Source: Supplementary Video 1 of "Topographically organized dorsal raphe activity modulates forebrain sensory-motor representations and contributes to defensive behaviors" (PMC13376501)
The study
The authors image calcium activity in dorsal raphe neurons, their forebrain axons and forebrain neurons of awake, head-restrained juvenile zebrafish (about 3 weeks old), at rest, during tail movements and during light or vibration stimuli. They also ablate the raphe and test behaviour.

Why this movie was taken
It illustrates simultaneous two-photon imaging of raphe neurons and infrared filming of the freed tail in a Tg(tph2:Gal4; UAS:GCaMP6s) fish; it is also cited for image alignment. GCaMP6s in tph2-labelled neurons brightens when calcium rises. Panels, left to right: raw fluorescence; %ΔF/F per neuron (warm = increase, cool = decrease; scale about -20 to 20%); fish and tail from below; time courses over a 0-500 s axis. The time courses are, top to bottom, a ΔF/F heat map, x and y image-motion corrections (µm) and tail angle (rad). No scale bar is visible; the orientation of the raphe panels and whether stimuli were given are not stated.

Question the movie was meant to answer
How does calcium activity in individual dorsal raphe neurons vary over time, and does it bear any relation to the fish's tail movements?

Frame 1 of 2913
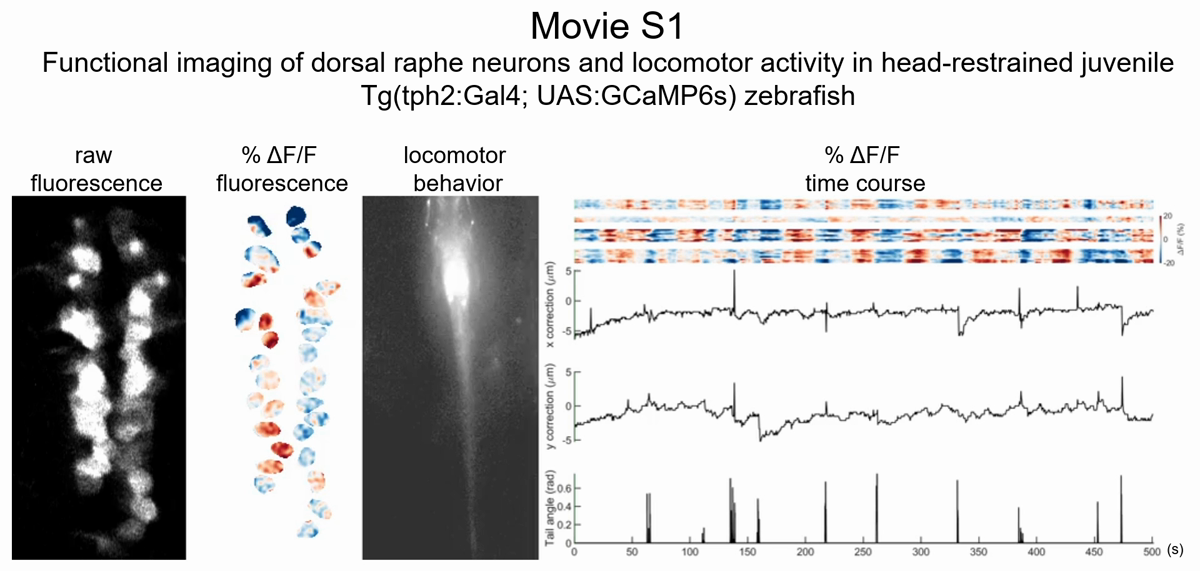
The dorsal raphe is the brainstem's main source of serotonin for the forebrain. Here its tph2-expressing neurons, which carry the serotonin-synthesising enzyme, lie in two columns of packed somata flanking a dark strip, probably the midline. When such neurons fire, calcium enters through voltage-gated channels and GCaMP6s brightens. The sensor integrates spikes over about a second or more, so it reports changes in firing rather than single spikes. Raw brightness also depends on expression level, making ΔF/F the better guide to activity. Raphe neurons in other work fire tonically and shift their rate with arousal, sensory input and movement; filming the freed tail tests that last link.

At the start the fish is quiet, its tail straight, yet the neurons are not in one common state: several in one column sit above baseline while many opposite sit below. Cells with both signs inside one outline probably reflect noise or slight tissue displacement. The time courses already show the full recording: groups of neurons alternate between high and low calcium over tens of seconds, whereas tail movements are brief and sparse. Slow activity therefore persists without swimming. Several movements coincide with jumps in image correction, so sharp signals at those moments need caution.

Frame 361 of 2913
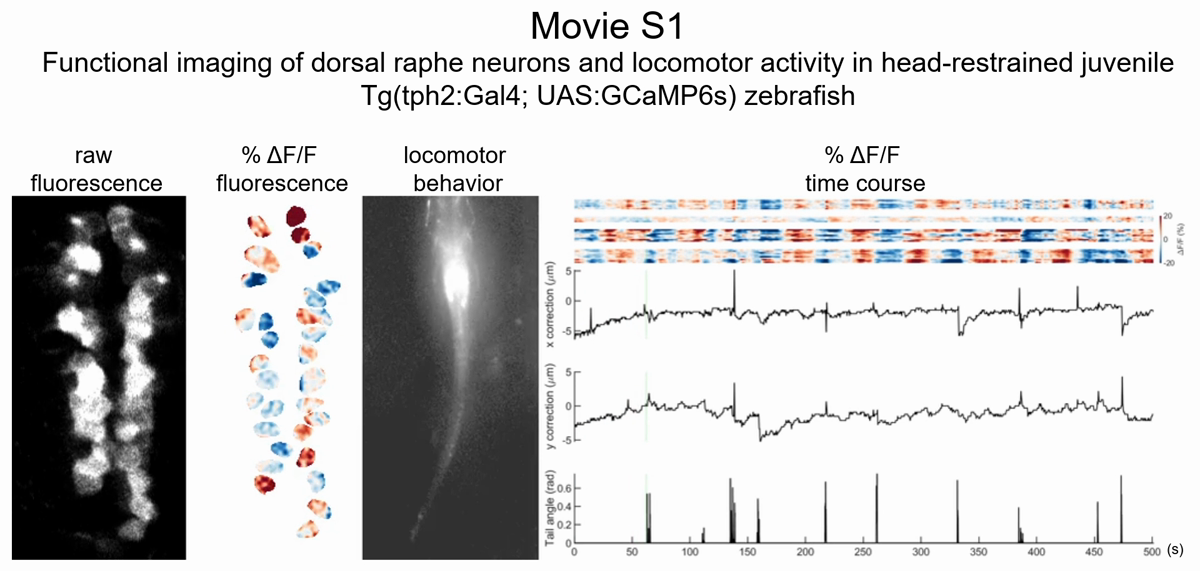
Most of the raphe neurons passed through a shared rise in calcium with the tail straight throughout the climb. They lay mostly below baseline at about 10-20 s, and the fish bent its tail once near 11 s, a bend that shows in the film but not in the tail-angle trace. Calcium stayed low after it, then increased on both sides from about 20 to 31 s, most strongly at one end of the columns. By 41 s several neurons at that end had dropped back while those mid-column stayed high, so the population is only partly synchronised. Common excitatory drive, perhaps linked to arousal, could produce this, with cells differing in input or excitability; an unreported stimulus is also possible. The first column-to-column contrast did not persist.

Activity dipped near 52 s and partly rebounded by about 59 s, then was falling again when the tail bent near 62 s. The neurons now diverge: the brightest pair is still strongly elevated while others are suppressed. That pair was already climbing at 52 s, so the bend did not start its rise. The fall began only a second or two before the bend, too close to order through this slow sensor. Small correction jumps and earlier slow drift mean displacement may contribute, especially in dim cells; one bout cannot establish coupling.

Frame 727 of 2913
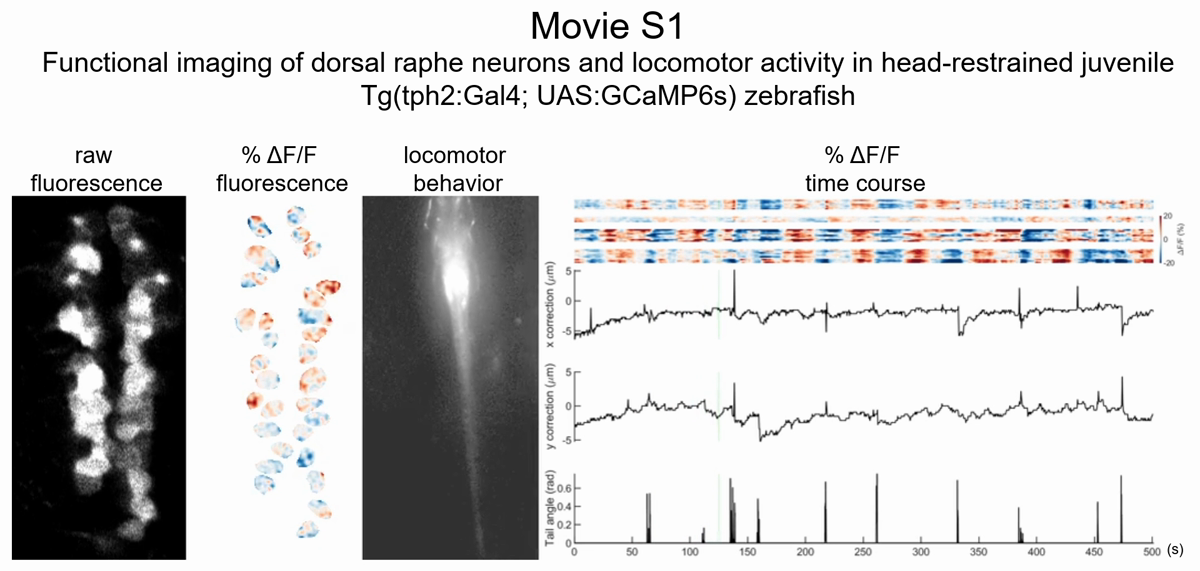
The raphe neurons went through a full low, high, low cycle of calcium, and the second fall began as the fish bent its tail. After the bend near 62 s most cells fell quickly, and the shared decrease was already deep by about 68 s. Activity partly recovered near 76 s and dipped again, less deeply, near 83 s. Both columns then climbed, and near 106 s most neurons were elevated, most strongly at the usually strongest end. The tail stayed straight during this climb, so swimming did not trigger it.

Near 107 s, at the peak, the film shows a tail bend that the tail-angle trace does not register; a smaller, registered movement follows near 111-112 s. Calcium was falling by about 108 s, many cells were below baseline by 114 s, and the end that had been strongest reached its low near 119 s before the population returned close to baseline by 125 s. GCaMP6s clears within seconds, so these falls probably reflect reduced firing. Waning common input or inhibition, perhaps including serotonin's own feedback through 5-HT1A autoreceptors, could produce them. Lower calcium has now followed movement twice from a raised state, but two cases cannot separate movement-linked suppression from the slow rhythm, and slight displacement may add to the signal in dim cells.

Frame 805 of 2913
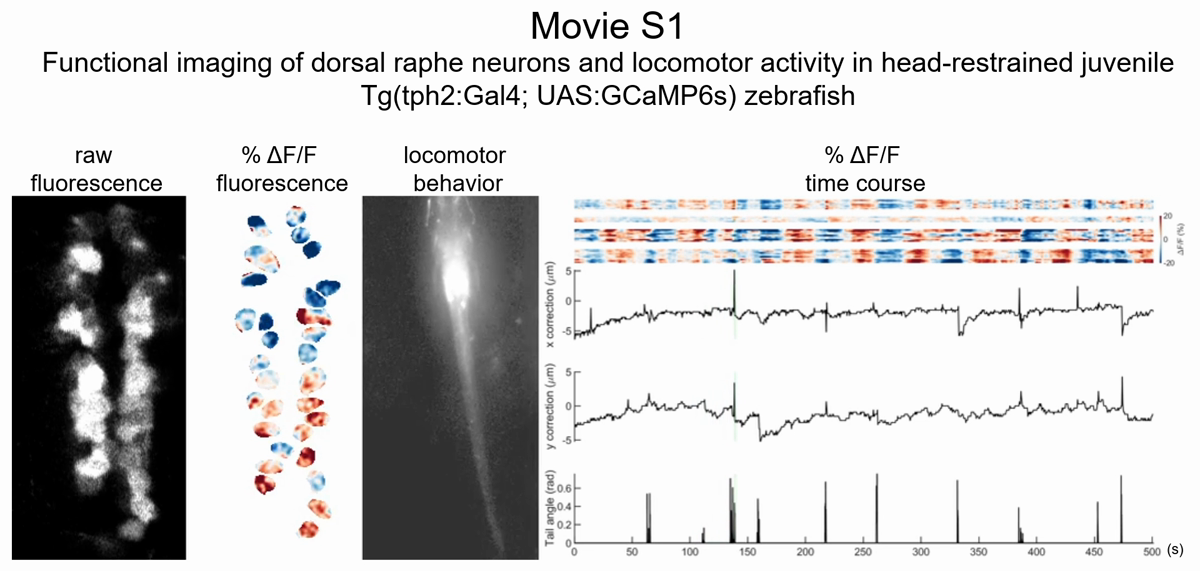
The raphe neurons split into opposing groups several seconds before the fish moved. From about 127 to 131 s, three neurons at one end of the columns climbed strongly while a few close neighbours, mainly in the opposite column, fell well below baseline; many others changed only mildly. The tail was still straight, so swimming did not start this divergence. Different inputs, or local inhibition, could drive it, and the build-up might reflect a changing internal state before movement.

The fish then bent its tail near 134 s and swung it vigorously near 136 s, with the split largely unchanged. By 138 s the three active neurons had fallen to or below baseline, and several cells toward the other end had risen. This reversal took about 2 s and coincides with the large correction jump, while small bright spots in the raw image faded. Tissue shifting out of focus therefore probably contributes, and this frame alone cannot show movement-linked suppression.

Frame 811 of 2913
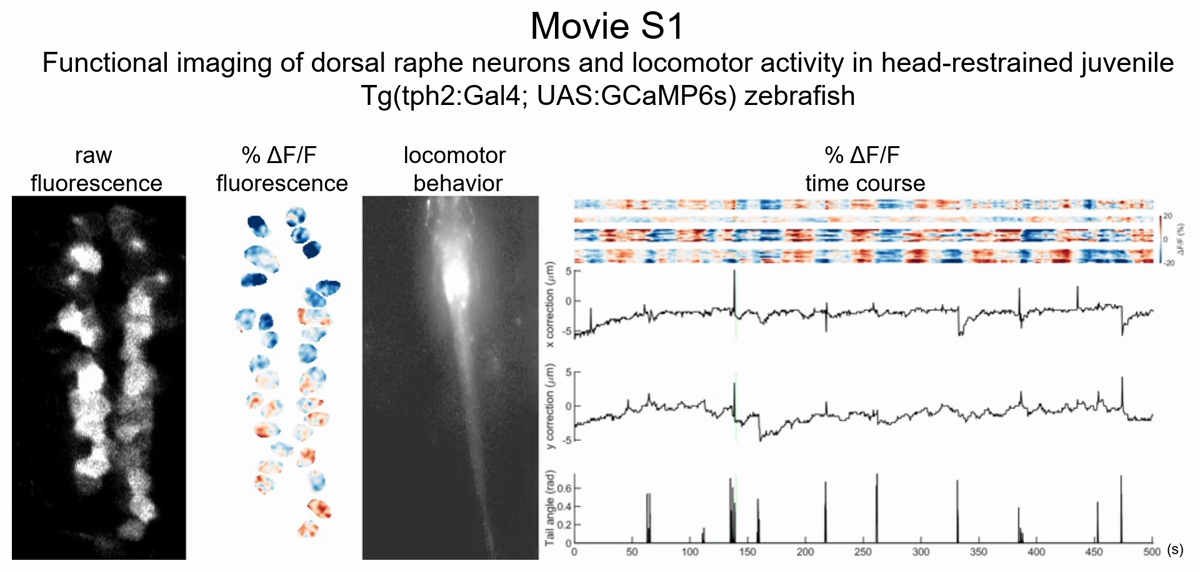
The raphe population is settling into a low-calcium state in the second or so after the vigorous swim, with its two ends behaving differently. Neurons at the end that had been active before the swim stay well below baseline, and a large cell there that had mixed signs is now almost uniformly low. Toward the other end, the strong increases seen at 138 s shrink to weak, patchy signals by about 139 s, while the tail hangs nearly straight.

The brief increases rose and faded with the sharp correction jump, and several cells faded together, so displacement probably explains much of them, although some GCaMP6s decay is possible. The decreases outlast the jump and persist as small bright spots return to the raw image, which makes a real drop in firing more plausible than it looked a moment ago. Inhibition or loss of excitatory drive after the swim could cause it, but the slow rhythm could too, and a small residual shift may contribute.

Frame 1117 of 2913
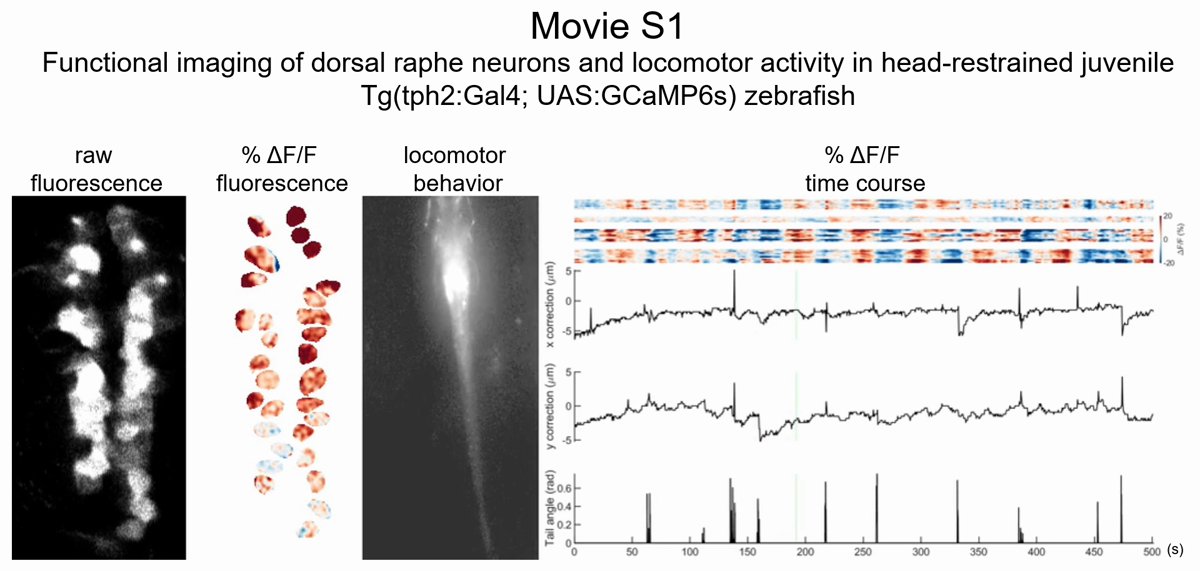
The raphe neurons stay mostly in their low-calcium state for about 40 s, then rise together without any swim. Most are below baseline at about 148 s, nearly recover by 151 s, and are sinking again by 155-157 s, before a tail bend near 158 s. They deepen further to about 162 s. By 165 s some cells in one column are high on one side and low on the other; that split, with the large y-correction drop, points to tissue displacement, so this deepening is weak evidence that movement suppresses firing.

The decrease still dominates at 174 s, long outlasting the vigorous swim, which supports a real drop in firing. By 183 s both columns rise, and by 192 s several cells at one end are near the top of the scale, while those at the other end remain weak or mixed. The tail is still, most strongly active cells brighten throughout, and the raw image brightens too. Residual drift alone is thus unlikely; returning shared excitation, or release from inhibition, probably drives the rise.

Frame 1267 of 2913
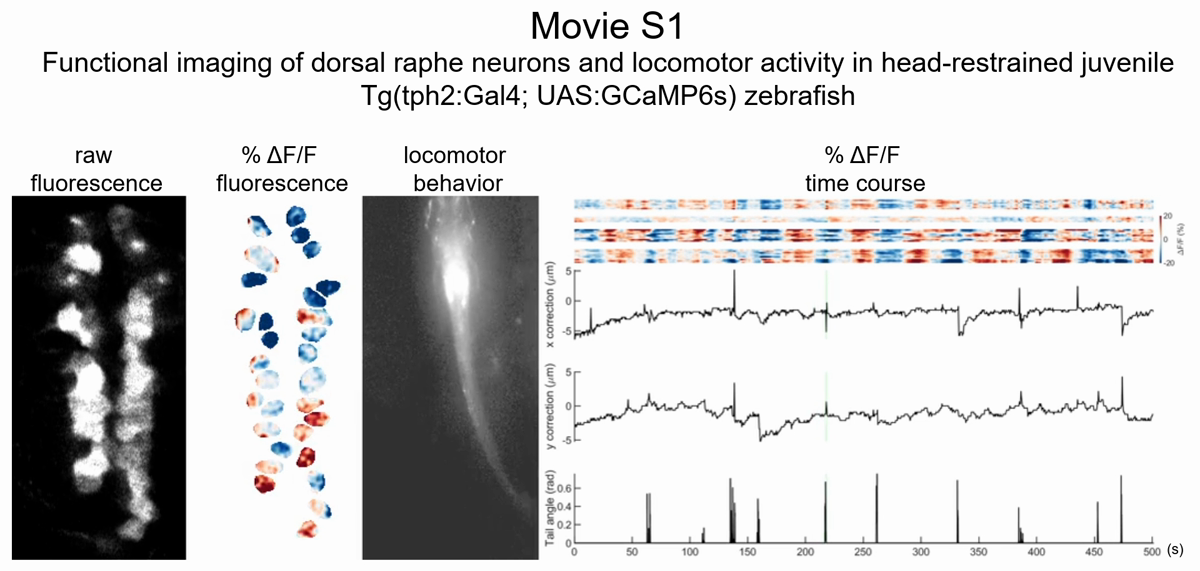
The raphe neurons end their shared high-calcium state and drop below baseline while the fish is still, so this fall needs no swim to start it. Activity stays high at about 196 s, and by 200 s it is waning, with several cells at the weaker end already low. The strongly active end holds on, partly rebounding near 205 s, before most cells in both columns drop below baseline by 209 s and more deeply by 213 s. Falling within about 4 s fits GCaMP6s clearing after firing slows, probably through loss of shared drive or active inhibition.

The tail bends only near 217 s, when the population is already low. This weakens the case that swimming causes these low states, although movement could still deepen them. During the bend, several cells at one end go darker still while a few at the other end jump up, as at 138 s. Because the x-correction jumps too and some cells show both signs, tissue displacement probably contributes to this sudden split.

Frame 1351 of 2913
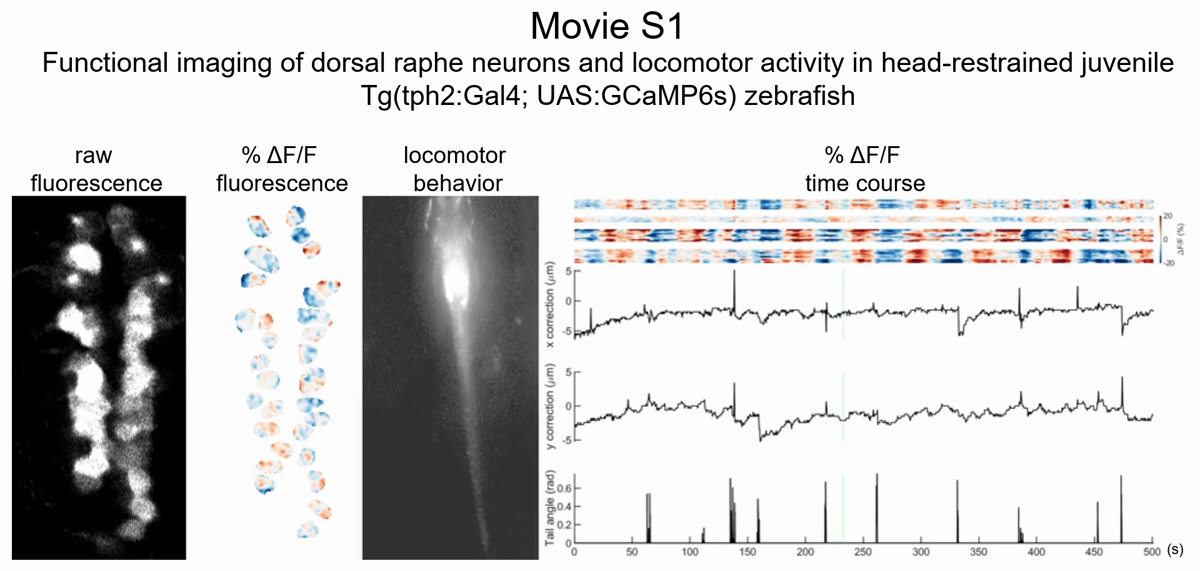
The raphe neurons hold a graded split along the columns for about 10 s after the bend, then relax toward baseline. The abrupt contrasts between neighbouring cells fade by about 220 s, as expected if they came from movement of the tissue. A smoother pattern remains in both columns: cells at the usually strongly active end stay deeply low, while many at the other end are moderately raised, some strengthening at 222-225 s. Because this outlasts the correction jump, the split at the bend was probably not all displacement. The two ends may receive different drive, or the bend may have affected them oppositely.

A small soma at the low end regains its brightness only around 225 s, so axial shift, which x and y corrections miss, may still contribute. From about 229 s the low end recovers and the raised end declines, leaving a weak, patchy mix by 232 s. The tail stays nearly straight, so no new swim triggers this convergence.

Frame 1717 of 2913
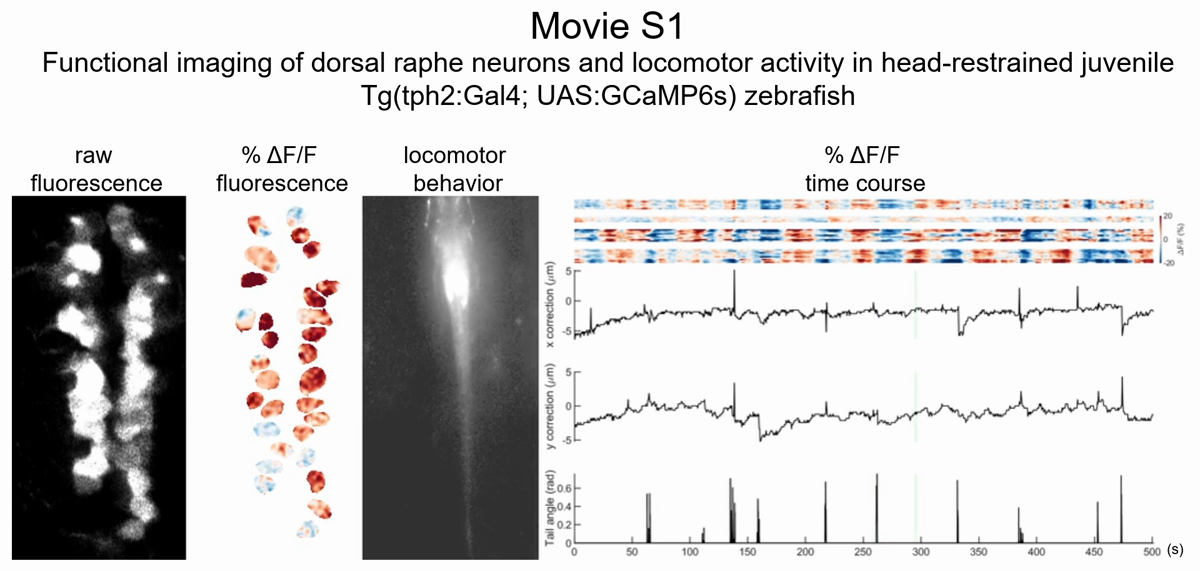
The raphe neurons go through another full cycle, high, low, then high again, and both rises start while the fish is still. From the patchy mix at 232 s, both columns are elevated by about 242 s and remain largely so at 253 s, so shared drive probably returns and is sustained.

The shared fall begins before the swim: activity wanes from about 250 s and the population average crosses baseline near 259 s, about 3 s before the tail bends near 262 s. Drive to most cells was therefore already failing. One neuron at the usually strongly active end is still near the top of the scale at the bend, but it drops close to baseline by 264 s and is deeply low by 274 s, with its neighbours. A few cells toward the other end stay mildly raised. The corrections shift only slightly, so a real decrease is likely; the bend could have reinforced it, especially at that end.

Activity recovers unevenly by 284 s, then rises strongly by 295 s. Two mid-column neighbours only mildly raised at 242 s are now among the strongest, while the end cell that was strongest then stays near or below baseline. Participation in a shared rise thus varies between these two cycles.

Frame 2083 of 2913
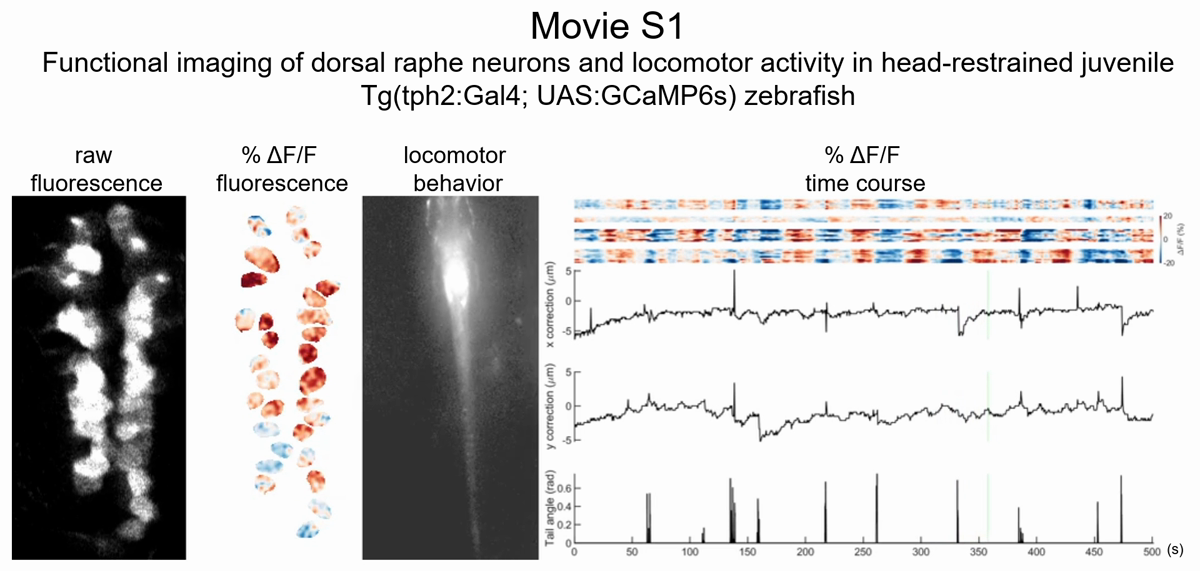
The raphe neurons complete another high, low, high cycle, and the fall again clearly begins before the swim. The shared rise weakens by about 305 s. By 316 s, several of the cells most active at 295 s are already low, while many toward the other end stay raised. The decrease is deep in both columns by 326 s, with the tail still straight. Shared drive is probably waning, or inhibition growing, and the cells most strongly coupled to it fall first.

The tail bends near 332 s, yet by 337 s most neurons are closer to baseline, so this bout did not extend the low state for the population. A few end cells are deeply low, including one that was strongly raised before the bend; the large x-correction jump makes displacement a likely contributor.

Activity returns by 347 s without a new swim and is still high at 358 s. Many of the cells active at 295 s are elevated again, so a core group recurs, with variable participation around it.

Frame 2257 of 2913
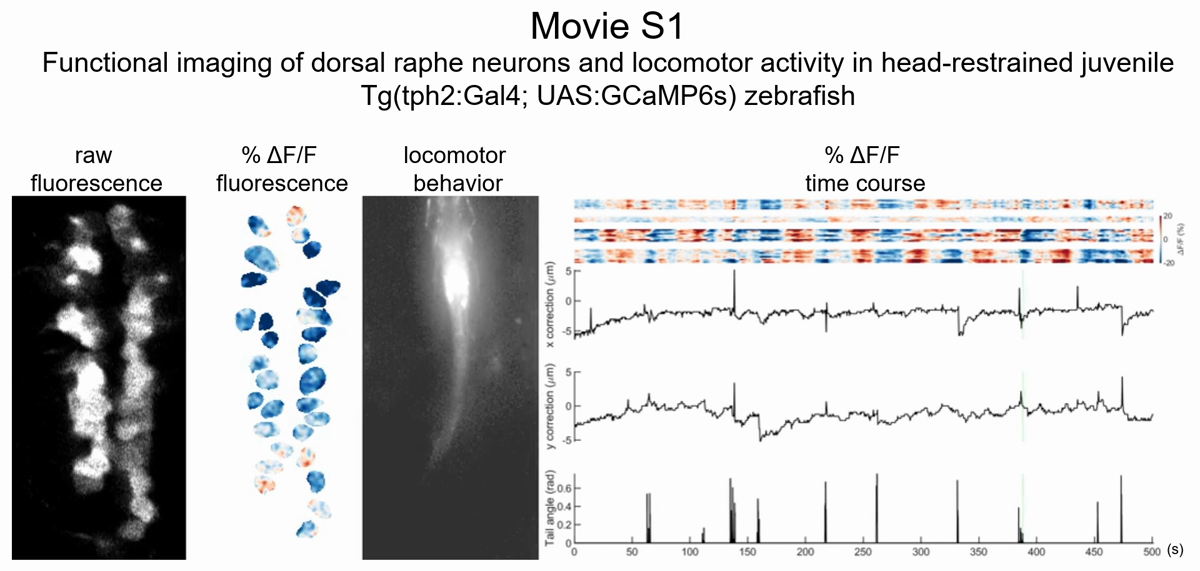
The raphe neurons lose their shared high-calcium state without a swim, then show a second, local activation before a near-global drop. By about 363 s many mid-column cells are near or below baseline. From 368 to 373 s a cluster at the usually strongly active end climbs to the top of the scale and stays high until about 383 s, while most others remain weak or mixed. The cluster probably receives its own excitatory drive, though some of its cells are dim and a slow y-drift runs alongside.

At 383 s the tail is still straight and several mid-column cells are rising. By 388 s, during a bout that began near 385 s, nearly every cell in both columns is low, including most of that cluster, and one column dims in the raw image. So steep a fall from a high state makes movement-linked inhibition more plausible here than at 217 s, when activity was already low. The x-correction spike means displacement probably contributes, and low states without swims show movement is not required.

